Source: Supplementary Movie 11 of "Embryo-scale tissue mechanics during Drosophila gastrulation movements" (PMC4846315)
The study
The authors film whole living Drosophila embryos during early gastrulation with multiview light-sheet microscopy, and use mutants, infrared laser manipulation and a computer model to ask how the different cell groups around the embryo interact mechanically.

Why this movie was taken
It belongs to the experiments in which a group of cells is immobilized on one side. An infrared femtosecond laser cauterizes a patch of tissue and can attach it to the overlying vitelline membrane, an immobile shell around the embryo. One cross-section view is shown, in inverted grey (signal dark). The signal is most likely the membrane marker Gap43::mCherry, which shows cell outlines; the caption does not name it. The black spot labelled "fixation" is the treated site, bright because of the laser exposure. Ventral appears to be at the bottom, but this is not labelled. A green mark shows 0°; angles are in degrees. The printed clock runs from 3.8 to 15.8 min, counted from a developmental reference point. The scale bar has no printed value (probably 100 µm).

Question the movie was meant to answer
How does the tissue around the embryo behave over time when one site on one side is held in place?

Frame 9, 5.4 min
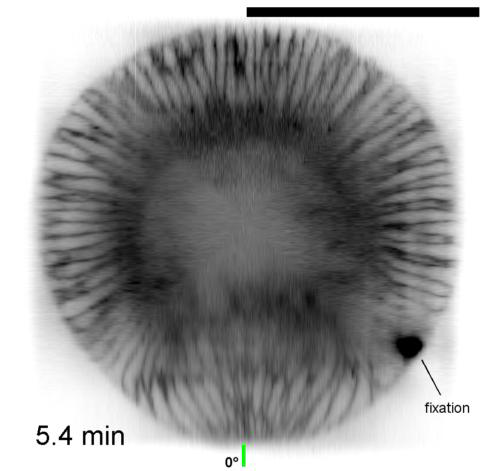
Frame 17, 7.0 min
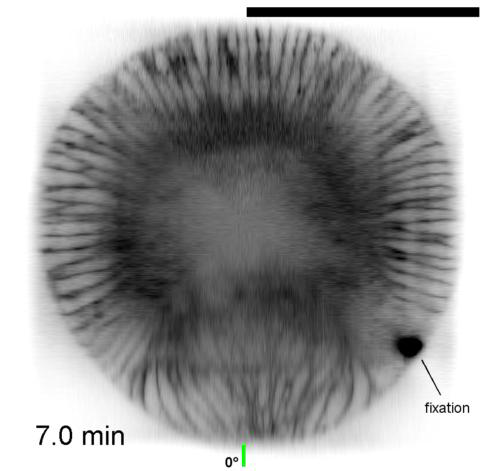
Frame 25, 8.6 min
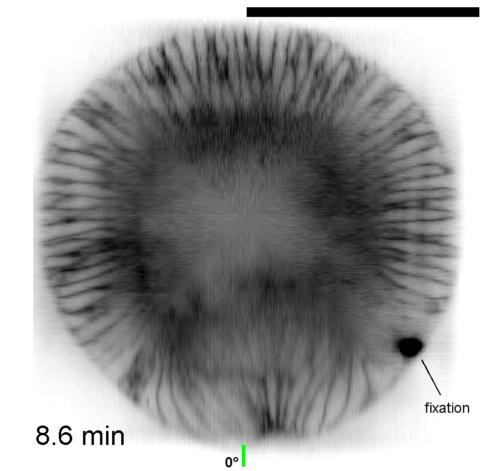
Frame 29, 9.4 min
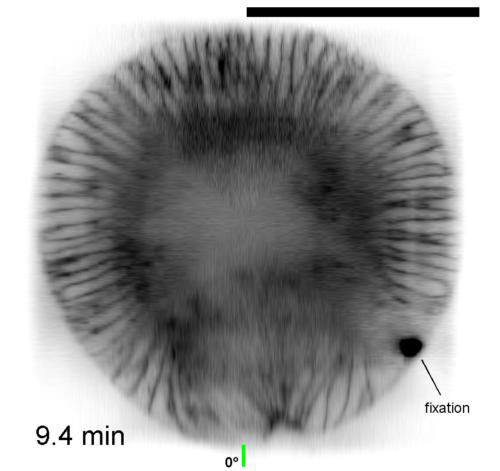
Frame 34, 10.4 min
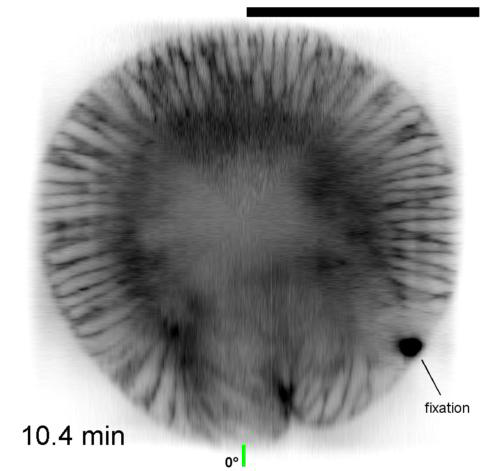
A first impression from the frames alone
Constricting apices move toward the anchor before the surface visibly folds. Seen: the point where ventral membranes converge leaves 0° by about 7.0 min and lies clearly on the fixed side by 8.6 min. A clear notch appears only around 9.2-9.4 min, while the patch stays still. Established: mesoderm apices are joined by junctions and contract through actomyosin. Inference: unequal yielding of the two flanks may choose the fold line while the sheet is still flat, so the furrow would not simply form at the centre and then be dragged. It is unresolved whether the same cells slide, or whether peak constriction passes to other cells nearer the anchor.

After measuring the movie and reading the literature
Pinned flank: constricting cells shift before folding
In one fly embryo with one side stuck to its shell, the shrinking belly cells slid as a group toward the stuck side for several minutes before they folded inward, so the fold began off-centre.

Two tests are missing: a burn at the same angle that fails to attach, and tracking in independent pinned embryos. What follows is one embryo, so the cause is inferred.

Here a patch on the right flank is stuck to the shell. The first reader saw the constricting ventral cells move toward it before the surface folds. That is correct. The densest cluster of membranes moves from the 0° mark at 4.2 min to about 8° at 8.6 min, and a tracer placed at 0° ends at 7.5-7.7°. Followed one by one, all membranes starting left of 12° that could be tracked through frames 1-25 moved toward the anchor: 3 of 3 and 5 of 5 at two depths, with central ones 1 of 1 and 2 of 2. The same cells slide; a small handover to other cells is not excluded. The outline indents at 9.0-9.2 min near 12°. The slide starts earlier than the reader's frame 9.

It is not image drift: the patch is still, and right-side membranes move weakly the other way (1 of 2 and 3 of 3). In an unmanipulated embryo, flanks close from both sides and the 0° tracer stays within 1° to 8.4 min. In a dorsally burned embryo the bright band changes by at most 4 px from 2.5 to 10.7 min at five levels, with no common direction.

The simplest reading is that a contracting sheet, held at one edge, slides toward that edge. Evidence against it counts too. Movie 10, probably the same embryo, shows nearly as much early shift behind the burn as beside it: coupling along the embryo could explain this, and so could a natural lean. The left-pinned embryo ends shifted left, but its convergence line looks nearly flat before 8 min.

The interpretation is therefore partly supported. The fold begins off-centre in space; that unequal flanks cause this is likely but untested. That they change which cells fold is not shown.

The source paper reports the midline displacement and its cause, and Fig. 4d,e and Supp. Fig. 10c plot the free flank advancing before the furrow deepens; its model shows the displaced end state. PMC9187723 shows anchors redirecting the contracting midline along the other axis. What remains new is a timing detail: constricting cells are carried off-centre before bending. A decisive test would track cells in several embryos pinned at different angles, beside unattached burns.

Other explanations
1. Natural left-right inequality or lean of this embryo. For: similar early shift behind the burn in Movie 10; near-flat early line in the left-pinned embryo; unpinned abnormal embryo in Movie 13 ends shifted. Against: final shifts follow the pinned side in 2 of 2 pinned embryos in Fig. 4f; pinned flank immobile. 20%.
2. Constriction handed to new cells nearer the anchor. For: notch lies slightly anchor-ward of the 0° tracer; one 0.0° membrane moved only 0.2° by frame 9. Against: tracer and peak agree to 1.1° at frames 17 and 25; followed central membranes move 4.0-6.8°. 10% as the main cause; a small contribution is not excluded.
3. Whole-embryo rotation or image drift. Against: patch and 55° tissue still, right mesoderm moving oppositely. Under 3%. Some same-direction movement occurs ahead of the burn in Movie 10.
4. Laser injury altering contraction. Against: dorsal burns give no such shift. Same-angle unattached burn untested. 5%.
5. Central furrow dragged later. For: most of the final 28° accrues after folding starts. Against as the full story: indentation already begins near 12°.

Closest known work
PMC4846315 (source, opened): nearest. Same experiment, direction and proposed cause; it reports the final midline angle. Left as new: only the position and cell-carried nature of the convergence point before folding, in one embryo.
PMC9187723 (opened): two asymmetric cauterised anchors on the ventral side change the direction of midline flattening (reproduced 3 times); same principle along the head-tail axis.
PMC9081377 (opened): lateral ectoderm disrupted without anchoring; constriction about two-fold slower, invagination delayed; no shifted midline in passages read.
PMC7717907 (opened): ectopic Rho1 furrows, neighbours bend toward them; no one-sided pin in passages read.
Not opened: PMC5693868, PMC8896829, PMC3774731.

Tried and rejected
First kymograph discarded: outline caught by printed labels; redone. Minimum of dV/dx as convergence point jumped between -14° and 18° and was dropped. Near frame 28 the 15 px density peak jumps to 14.5° because the notch splits the cluster; used only to frame 25. Movie 10 band was contaminated by the printed dashed midline; masked in a check, where the anterior level gave no steady trend. In Movie 7 the density peak fails after 6.2-7.3 min; its two followed central membranes went opposite ways (+1.5, -3.2°). Movie 16 band position is unreliable from about 15 min, after invagination (the script stopped at a final scale-bar step, so no scale). Six literature searches found no closer report.

